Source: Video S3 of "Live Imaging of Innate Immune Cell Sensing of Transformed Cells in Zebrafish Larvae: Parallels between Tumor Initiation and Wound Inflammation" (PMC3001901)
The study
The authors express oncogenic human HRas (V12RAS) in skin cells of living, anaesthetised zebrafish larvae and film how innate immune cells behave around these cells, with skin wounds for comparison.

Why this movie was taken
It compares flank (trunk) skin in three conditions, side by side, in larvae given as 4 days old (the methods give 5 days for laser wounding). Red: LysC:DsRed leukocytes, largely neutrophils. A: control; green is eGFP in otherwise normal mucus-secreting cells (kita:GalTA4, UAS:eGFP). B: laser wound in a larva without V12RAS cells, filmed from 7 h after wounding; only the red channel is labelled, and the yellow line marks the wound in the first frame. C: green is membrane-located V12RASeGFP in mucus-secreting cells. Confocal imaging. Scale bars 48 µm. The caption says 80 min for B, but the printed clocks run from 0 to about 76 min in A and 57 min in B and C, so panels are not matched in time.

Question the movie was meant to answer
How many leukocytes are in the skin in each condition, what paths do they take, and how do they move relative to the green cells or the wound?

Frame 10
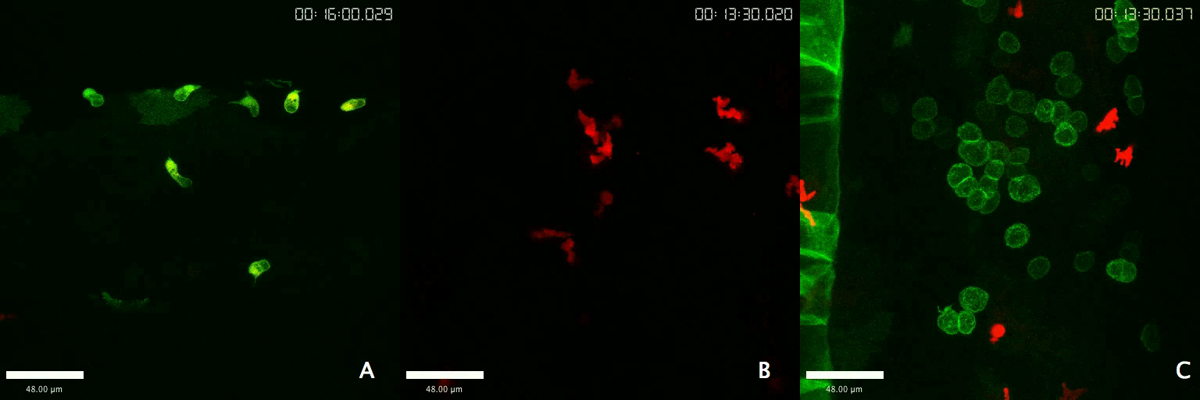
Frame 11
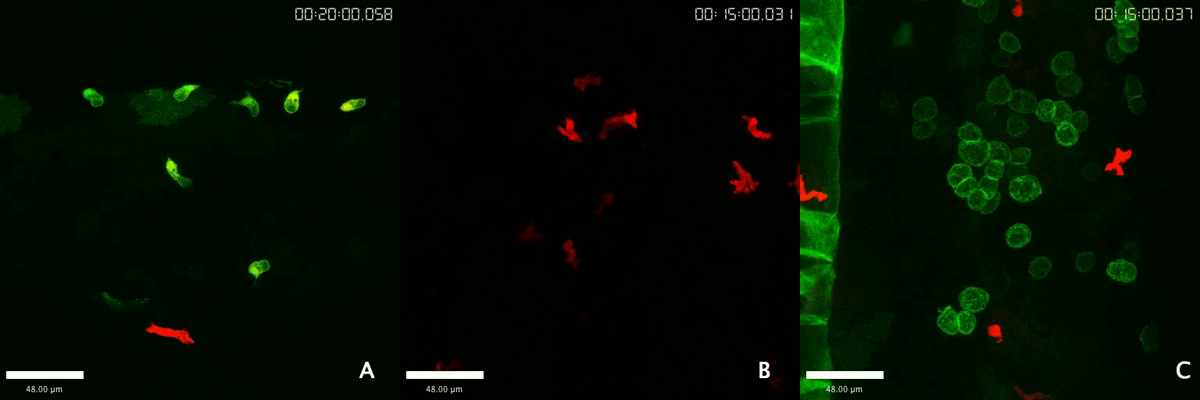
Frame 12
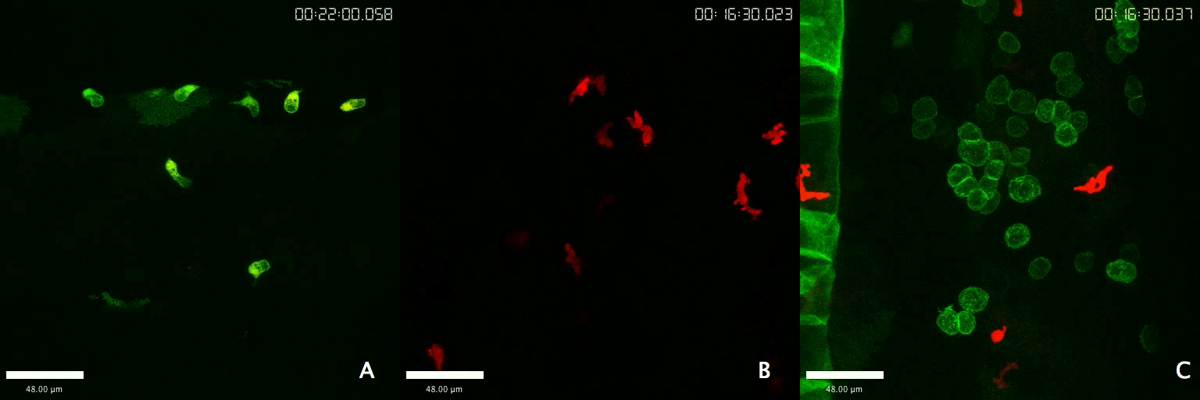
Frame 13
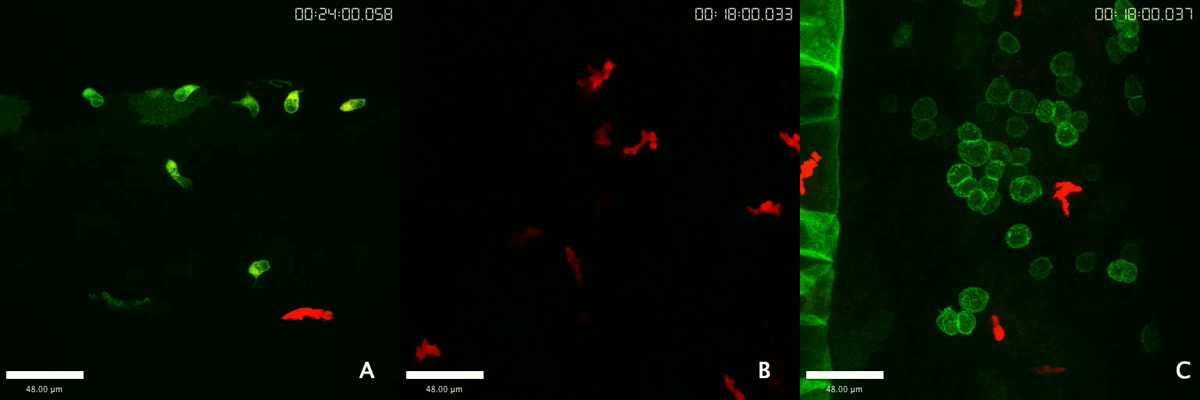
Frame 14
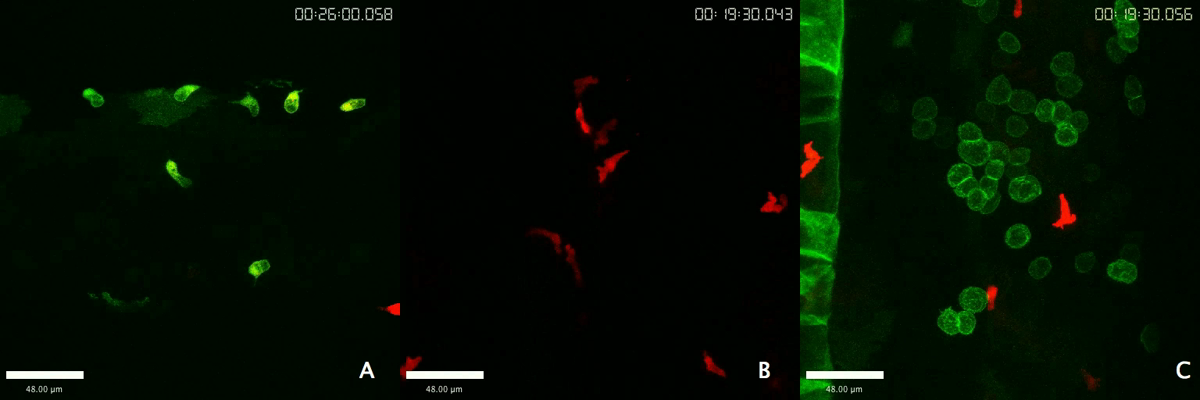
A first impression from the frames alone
Control leukocytes shuttle both ways along one narrow lane instead of roaming the skin. Seen: nearly every control leukocyte, from the edge signal at frames 9-10 to frame 39, lies in one strip roughly 25 µm deep near the bottom of the field. They travel toward one edge in frames 11-14 and 36-39 and toward the other in frames 16-18 and 29-32. The rest of the skin, including the upper eGFP row, stays empty apart from a sliver at one margin in frame 28. Inference: the cells may follow an anatomical track such as a vessel wall, septum, nerve, or fin or body-wall boundary. Alternatively, only this strip lies at a depth where leukocytes are visible. Either way, straight, fast 'transit' in control may reflect the route, not the absence of oncogenic cells, which affects the comparison of paths and speeds. The notes describe single transits but not the shared lane.

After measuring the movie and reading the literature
Control neutrophils commute along one muscle-boundary lane
In the one unwounded control larva filmed here, all five passages by neutrophils (three one way, two the other) ran along a single narrow line, which the authors themselves identify as the horizontal myoseptum, the seam between upper and lower trunk muscle.

What could not be tested comes first: nothing in this movie labels the structure under the lane, there are no z-stacks, and there is one control larva. The cause of the guidance is therefore unknown. Two other control films do not show the lane: one cell jitters in place in Video S2A, and two cells cross obliquely in Video S14. Those fields may be elsewhere on the body.

What is seen is clear. A control larva has few neutrophils in its flank skin, and here they keep to a road. In panel A, 22 of 23 detections and 5 of 5 transits lie in one strip; the exception is a sliver at the left margin in frame 28. Centroids span 25 µm, and a 28 µm band holds 99.5% of red pixels, while no such band exists in the wounded or V12RAS panels. Two transits go right and three left, the last of these resting on two points. They may be as few as one to three cells, and the chance estimates were made after the band was noticed (7e-6 for five independent transits, 0.0035 for three). The lane has a fixed dark stretch in which cells fade mid-passage, probably by leaving the imaged layer.

The reader's first inference, an anatomical track, is what the authors report. They say control cells migrate along the horizontal myoseptum as though following a cue, and call it the normal patrolling route. Figure 2D shows the footprint with the gap and Figure 2G shows arrows both ways. Similar lanes appear in Figures 3B, 6H-J and 7D, and in Videos S12 and S5B, all V12RAS larvae.

The second inference, that control paths are straight because of the route, is only partly supported. In the untreated V12RAS larva of Video S12A, movement on the lane was straighter than off it (median index 0.94, n = 13 windows, against 0.74, n = 17), but not significantly (p = 0.10). In the DPI larva, cells on the lane were less straight (0.85, n = 32) and slow, so the lane alone does not ensure straight transit. Speed in panel A is about 20 µm/min by its 2-min clock, but the Methods give 1 frame/min, and S12A lane speed is about half that, so I draw no conclusion from speed.

Lymphatic precursors use the same seam earlier in development, but four searches found no second paper on neutrophils there. The observation is sound and already stated and plotted in the source paper.

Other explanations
1. Visibility artefact, only this strip holding leukocyte-bearing tissue in the imaged depth (0.07 as sole cause). For: the fixed dark gap; no z-data to exclude it in this larva. Against: in B, C and S12A cells are visible away from any lane. 2. Crawling in or along a lymphatic or vessel within the myoseptum (0.15, a form of the main explanation): not excluded; two-way, shape-changing movement speaks against carriage by blood flow. 3. Chance from few cells (under 0.03): the p values are post hoc and weaker if there are one to three cells. 4. Drift or splicing (under 0.01): eGFP cells stay put to within a few pixels. One cell returning versus several cannot be decided from the pixels; the paper draws three tracks.

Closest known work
PMC3001901 (source, opened in passages): same larva, lane, tracks and MI. Left over: only the explicit statement of two-way use, the band widths and the on/off-lane comparison. PMC9042226 (opened in passages): lymphatic precursors reach the horizontal myoseptum at about 34 hpf and leave it about 10 h later; same place, different cells, earlier stage; a search for 'neutrophil' there returned no passage showing neutrophil traffic. PMC10427629 (opened in passages): steady-state neutrophil migration in larvae; no passage on the myoseptum. PMC7226149 (review of inflammation in zebrafish tumour models; abstract only). Four searches found no second paper on this lane.

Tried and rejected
Low-threshold search for red cells elsewhere in A: only the frame-28 sliver. Same band measure in B and C as positive check that scattered cells are found. Stretched mean green to identify the structure under the lane: inconclusive. On/off-lane straightness in S12: p = 0.10 in A; B against; C had no on-lane windows at the size cut-off used, so it is uninformative. Automatic tracks were not hand-checked. S4 shares not used, as wounds draw the cells. Speed not compared between panels, because the clocks disagree with the Methods frame rate; S12A lane speed is 9.3 µm/min, about half that in S3A. My first report called the S12 band about 28 µm; it is about 45 µm.

